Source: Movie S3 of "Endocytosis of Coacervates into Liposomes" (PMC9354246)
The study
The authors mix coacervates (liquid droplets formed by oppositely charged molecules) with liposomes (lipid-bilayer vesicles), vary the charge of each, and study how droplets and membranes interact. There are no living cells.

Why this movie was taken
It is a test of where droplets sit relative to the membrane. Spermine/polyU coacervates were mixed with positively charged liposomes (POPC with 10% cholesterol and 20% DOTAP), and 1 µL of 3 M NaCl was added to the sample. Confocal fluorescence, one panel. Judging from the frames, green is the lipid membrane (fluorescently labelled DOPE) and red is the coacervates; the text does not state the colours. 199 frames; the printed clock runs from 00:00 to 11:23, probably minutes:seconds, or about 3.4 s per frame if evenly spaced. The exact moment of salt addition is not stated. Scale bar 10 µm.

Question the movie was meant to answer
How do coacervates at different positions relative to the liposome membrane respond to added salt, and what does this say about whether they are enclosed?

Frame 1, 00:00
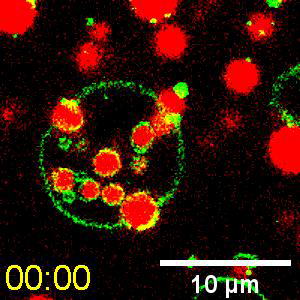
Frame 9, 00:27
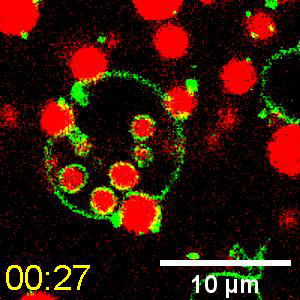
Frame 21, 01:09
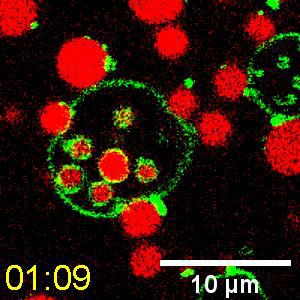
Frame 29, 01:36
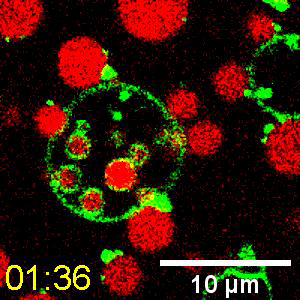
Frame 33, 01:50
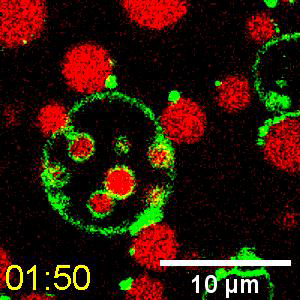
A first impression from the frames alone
The liposome stays round and nearly full-sized in salt strong enough to dissolve every exposed droplet. Seen: the liposome narrows only from about 11 to 10.4 µm and becomes rounder, while all exposed spermine/polyU disappears. For a sphere this is about a 15% volume loss, part of which may be a section effect. Established: a bilayer passes water much faster than NaCl, so a sealed liposome in clearly hypertonic salt should lose much of its water and turn slack or indented. Inference: either the osmotic step was small compared with solutes already in the lumen, or salt entered through transient pores or defects while polyU stayed out. The second option would break the simple argument that enclosed droplets survive because the outer membrane excludes salt. Retention would then show a barrier to polyU rather than to salt.

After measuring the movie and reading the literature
Salted liposome shrinks, yet some inner droplets swell
In one liposome the loss of size is about what the added salt should cause, so staying round is not puzzling; but three of eight followed droplets inside it swelled in their lipid coats, which hints, without proof, that salt reached them.

What cannot be tested comes first. There is one liposome with salt in the movie set, one focal plane, no osmolarity reading and no probe for salt in the lumen. Everything below is limited by that.

A liposome placed in strong salt should lose water. The first reader saw this one stay round and nearly full-sized and asked whether salt had leaked in. The roundness is real: circularity rises to above 0.99 by frame 45 while exposed droplets fade almost to background. The size change was underestimated for the first two minutes: the section goes from about 11.0 to 10.0 um, a 25% volume loss if both sections are equatorial. The supplement gives 1 uL of 3 M NaCl into 40 uL and a 300 mM sugar buffer; by my arithmetic a salt-tight liposome should lose 22-26%. Against this, the section widens again to 10.77 um at frame 162. If the microscope was refocused there, the true loss is only about 6%. Neighbours did not shift, which argues against refocusing but does not exclude it.

Roundness does not exclude water loss. Deflated GUVs are known to store spare membrane in inward buds and smooth out (PMC10859933), and this liposome is full of coated droplets and lipid clumps. The puzzle as posed is probably ordinary.

Whether survival of enclosed droplets shows a barrier to polyU rather than to salt remains open. Three of eight tracked segments of inner coats swelled, five did not. The clearest went from 1.73 to 2.73 um as its red fell from 136 to 32, with total red ending near its start but peaking 67% higher midway; a second swelled to 2.2 um, then shrank slightly. In a third the total red nearly doubled, so simple dilution fails there. One early segment lost red with little change in size. Without salt, the one coat in Movie S4 that could be followed kept its size for ten minutes. Salt reaching some coats, through the outer bilayer or through narrow necks, would fit; neither was tested.

In two of five one-frame size jumps a coated droplet left the section at the same moment. The area gained was 51% and 77% of that expected from merging. This is a lead only.

The paper shows the intact liposome in Fig 1d and Fig S4, and states that engulfed droplets were not dissolved; I found no plot of liposome or coat size. New here is only the swelling of some coats in one liposome. A lumenal chloride dye with z-stacks would decide.

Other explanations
1. Salt crosses the outer bilayer and polyU does not (first reader's second option). FOR: 3 of 8 tracked segments swell, which water loss alone should not cause; the section regrows 10.0->10.23. AGAINST: 5 of 8 do not swell; bright coats such as C (red 196->186) stay dense in the same lumen; one early segment lost signal with little size change (red 233->75, red*d^3 1043->356), so content is not always kept; the first shrinkage fits salt kept out. About 30%.
2. Salt reaches certain coats through narrow necks open to the bath. FOR: explains why only some coats respond and where the extra coat area comes from (x2.5 for A). AGAINST: coats move in the lumen; no neck resolved. About 30%.
3. Focus change. FOR: single plane; would explain one-frame jumps and a droplet leaving view. AGAINST: neighbour shift 0.2 px or less at 101->102 and 161->162; coats that stay differ by no more than about 0.3 um; but the neighbour's fitted diameter is too noisy to help. About 35% for the jumps. It explains coat A's smooth growth less well.
4. Osmotic step too small to matter. AGAINST: recipe gives about 25-35% extra osmolarity. About 10%.
5. Bleaching. AGAINST for A: B holds 96-99 in frames 107-181 while A falls 92->37. In S4 a coat fades 173->150, so some bleaching is likely.
6. Coalescence of coats. FOR: coat E's red*d^3 rises 756->1444 and A's rises 728->1215 before falling to 669. AGAINST: A grows gradually. About 25% as a contributor.

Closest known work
PMC10859933 (opened at passages), nearest: sucrose GUVs in hypertonic glucose lose volume, are briefly flaccid, then smooth out with inward spherical buds; on re-inflation some invaginations return area. Same: round after water loss, area in inner compartments. Differs: sugar instead of salt, POPC without DOTAP, no coacervates. Left as new: only the swelling of some coated coacervates, from 1 liposome.
PMC12097097 (opened at passages): membrane-coated coacervates survive 200/500 mM NaCl (0.82/0.76), GUVs 0.74/0.60, bare coacervates dissolve (0.14/0.06). Same: a coat protects, vesicles survive. Differs: endpoint counts, no nested compartment; passages read do not report swelling in salt.
PMC6470218 (abstract only): small molecules entering through protein pores trigger coacervation in liposomes.
PMC9354246 (source, opened at passages).

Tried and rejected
First automatic contour lost the lower-left wall at frames 7-20; replaced by hand-seeded tracing. Circle fits in frames 8-30 scatter (9.1-10.7 um) because the outline is dented; not used. No released red seen in the lumen after the jumps (4.2 before, 3.7-4.5 after); clipped 8-bit data could hide it. Merging of the lost coat predicts about 19 um2 of added membrane; measured 9.7 and 14.7 um2, i.e. 51% and 77%, so agreement is only rough. S4 tracks 'top-big' and 'right' jumped between objects, leaving one control coat. The neighbour diameter fit was too noisy. Jumps were not measured in the no-salt movies, so it is untested whether they depend on salt.

